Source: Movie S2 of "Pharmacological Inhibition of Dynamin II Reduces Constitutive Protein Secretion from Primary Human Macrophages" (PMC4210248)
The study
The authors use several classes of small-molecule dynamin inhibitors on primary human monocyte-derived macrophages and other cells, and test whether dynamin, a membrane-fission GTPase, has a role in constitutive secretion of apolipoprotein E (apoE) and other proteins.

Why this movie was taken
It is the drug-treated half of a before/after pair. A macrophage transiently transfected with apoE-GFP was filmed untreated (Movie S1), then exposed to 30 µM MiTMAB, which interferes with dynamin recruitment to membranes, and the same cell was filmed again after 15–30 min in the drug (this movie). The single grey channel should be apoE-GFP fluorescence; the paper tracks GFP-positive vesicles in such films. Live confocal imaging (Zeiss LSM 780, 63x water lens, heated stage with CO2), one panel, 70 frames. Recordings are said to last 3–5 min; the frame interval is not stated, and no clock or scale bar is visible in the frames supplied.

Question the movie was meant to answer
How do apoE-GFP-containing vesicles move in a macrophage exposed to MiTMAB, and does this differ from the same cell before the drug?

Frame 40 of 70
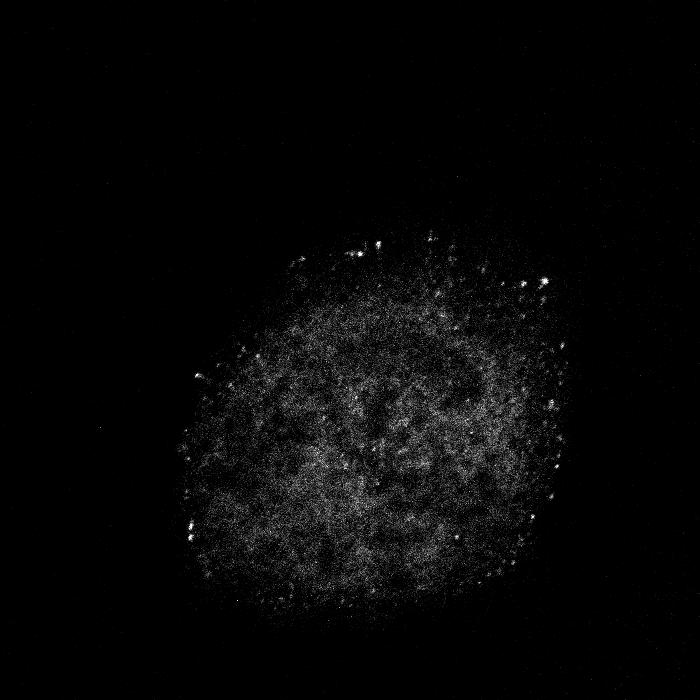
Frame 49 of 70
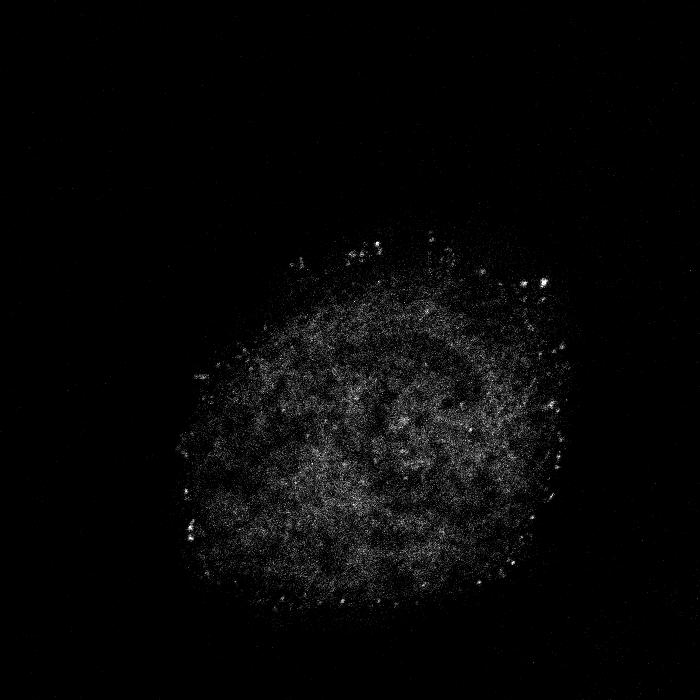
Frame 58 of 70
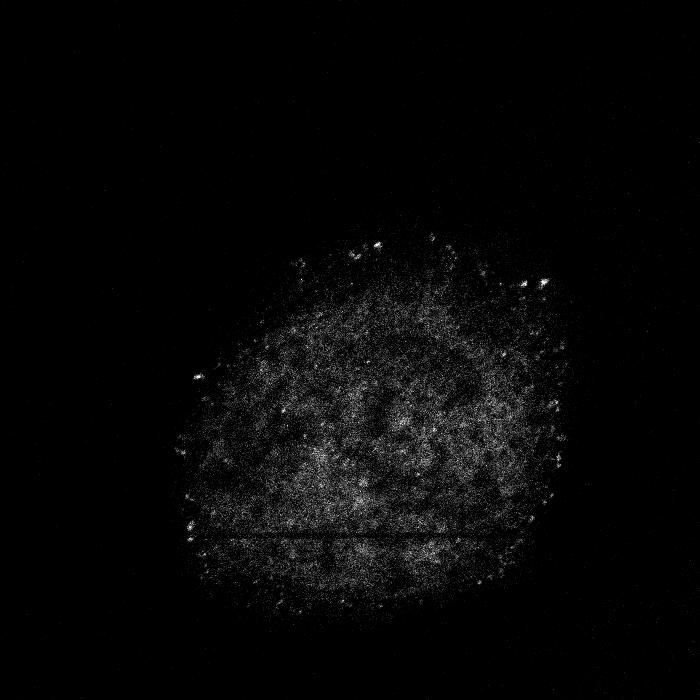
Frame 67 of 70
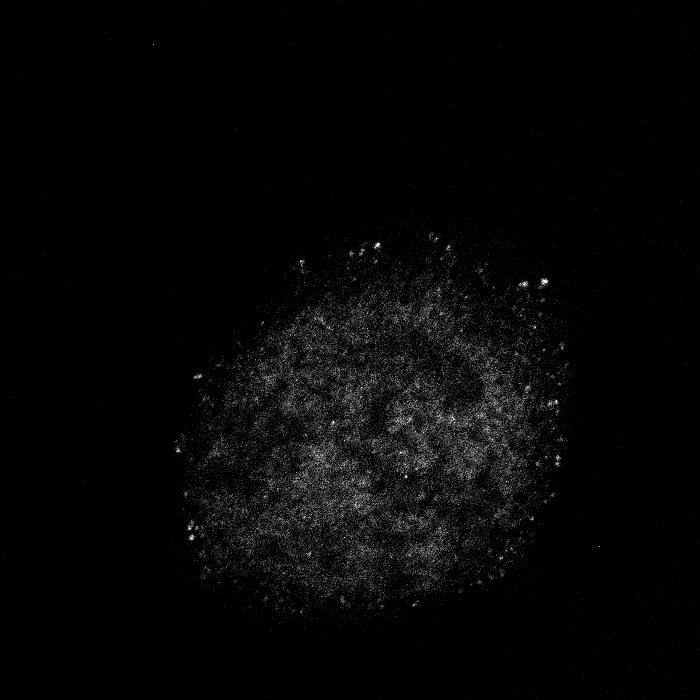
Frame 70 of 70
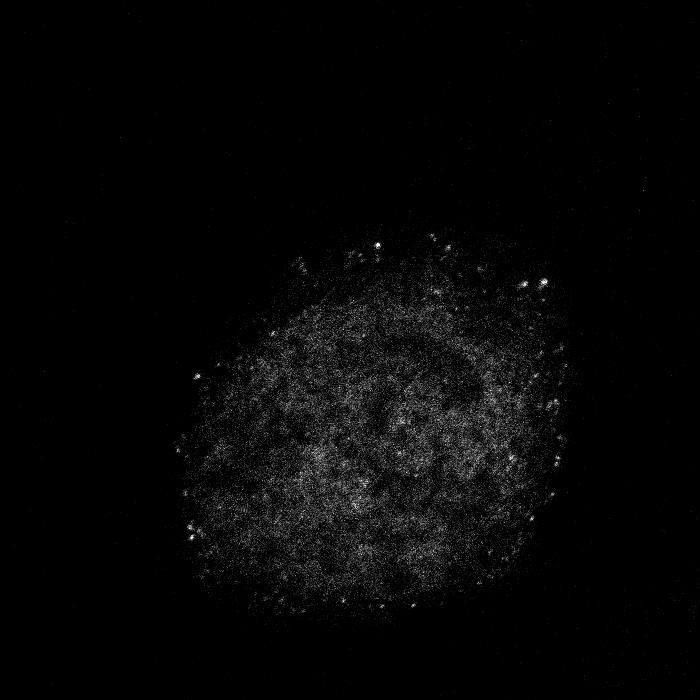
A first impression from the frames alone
One vesicle may make an out-and-back trip along the same line with a long stop between. Seen: a punctum steps sideways over frames 48–54, a punctum holds at the end point through about frame 64, and in frames 65–67 a punctum moves back over much of the same path. The notes treated the two moves as separate events, but the sites line up. Inference: one carrier may have paused for about ten frames and then reversed on one track, as with opposing motors or a tether. This would be reversing transport in the drug rather than lost transport. Identity across the pause is not proven.

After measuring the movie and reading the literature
One vesicle runs, stops, then briefly backs up
In one macrophage treated with a dynamin blocker, one apoE-carrying vesicle sits still, runs, stops for about ten frames, backs up about a third of the way and then returns to its stopping place; stop-and-reverse moves also occur in an untreated cell from the same paper.

Tests that could not be run come first: no microtubule label, z-stack or frame interval exists for this movie, so track identity, motors and true speed stay untested. A drug-against-control rate also cannot be given: in S2 the automatic detector finds one track, no more than shuffled frames give. What follows is one event, one vesicle, one cell.

That event is real. A single apoE-GFP punctum can be followed from frame 24 to 70, with weak points. It sits at x about 377 in frames 26-43, runs 40 px right in 44-54, sits at x about 417 in 55-62, creeps back, and reaches x=405.5 at frame 67. The decisive test is occupancy: the stop site holds signal through frame 64, is empty in 66-68 and fills again in 69-70, while the return sites are empty through frame 65, lit in 66-67, and empty afterwards. Two vesicles would have to trade places exactly, twice. Frame 68 is the soft spot: the assigned peak is weak and an off-path peak is brighter.

The first reader's account needs two changes. The return covers 12 px, about 30% of the outward run, and lies 1-2.4 px off the outward path, so one track is plausible but not proven. The vesicle then goes back to its stop. A tether or swinging filament could do the same; nearby structures stay in place, which rules out bulk motion only.

The wider reading, reversing transport in the drug rather than lost transport, adds little. The paper reports slowing, with some vesicles almost stationary, not loss, and Fig. 5C shows treated vesicles up to about 1 µm/s. Fig. 6 shows an intact microtubule network in fixed MiTMAB cells, with raised tubulin acetylation, so tracks are probably available. The paper mentions multi-directional control movement but no pauses or reversals were found in its text.

Nor is reversal special to the drug. Untreated S3 has 8 bright run-stop-reverse tracks against 0 in two shuffles, one viewed. The S1 candidate is ambiguous because a second punctum lies nearby, and S4 has 6 against 2 by shuffling. Direction switching of post-Golgi carriers is already described, most closely for Rab6 vesicles, and runs, pauses and reversals arise from dynein and kinesin together in vitro.

So the observation stands, slightly corrected; the mechanism is unproven; and the finding is a single new example of a known behaviour.

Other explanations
1) Two vesicles handing over. For: steps of 7-15 px, weak frames 65 and 68, and a brighter off-path peak in 68. Against: mutually exclusive occupancy of sites. About 0.05.
2) Elastic tether or swinging filament at the stop. For: rapid return to the stop at frames 69-70, short 12 px excursion. Against, weakly: three neighbouring structures and a nearby patch (the closest about 8 px away) show shifts of 0-2 px in frames 64-70, save one outlying correlation fit of 13 px at frame 66 in the (418,465) patch, which contains the vesicle itself. This excludes bulk cytoplasm motion, not one moving filament. About 0.2-0.25.
3) Drift, scan or repeated-frame artefact. Against: checks. Under 0.02.
4) The drug causes reversal. Not supported: S3 untreated has such tracks. About 0.03.

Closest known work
Nearest: PMC7710357 (passages opened). Rab6 post-Golgi secretory vesicles with acute direction switches on microtubules are already described and split into opposite runs. Same behaviour and carrier class; differs in cell, cargo and absence of dynamin drug.
PMC4210248 (source, passages opened): same movie, mean slowing and multi-directional control movement.
PMC10662051 (passages opened): runs, pauses and reversals with dynein plus kinesin-3, in vitro.
PMC12937800 (passages opened): run/pause intermittency is general; fewer engaged motors give slower runs and longer pauses.
PMC4021352 (passages opened): bidirectional ER-to-Golgi carriers.
PMC11811055 (abstract only): dynasore and synchronised cargo release.
The earlier apoE/microtubule paper of the same group was not found in PMC. Left as new: one resolved example in apoE-GFP under MiTMAB.

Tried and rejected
Comparing reversal rates between drug and control: could not be done. In S2 the detector finds 1 track (this one), while shuffled frames give 2.4 on average and 3, 1, 0, 5 with the stricter version; the S2 count as such is therefore not above chance and the event rests on the site-occupancy test. Three of four S1 hits at looser settings are dropped: (193,361) and (323,437) are faint or cross-linked, and the third (264,600) is ambiguous. Speeds in µm/s: not possible, as frame interval and pixel size are unknown. The (418,465) structure contaminates a wide kymograph band; spot fits were used instead. Microtubule label and z-stacks asked for by the first reader do not exist.

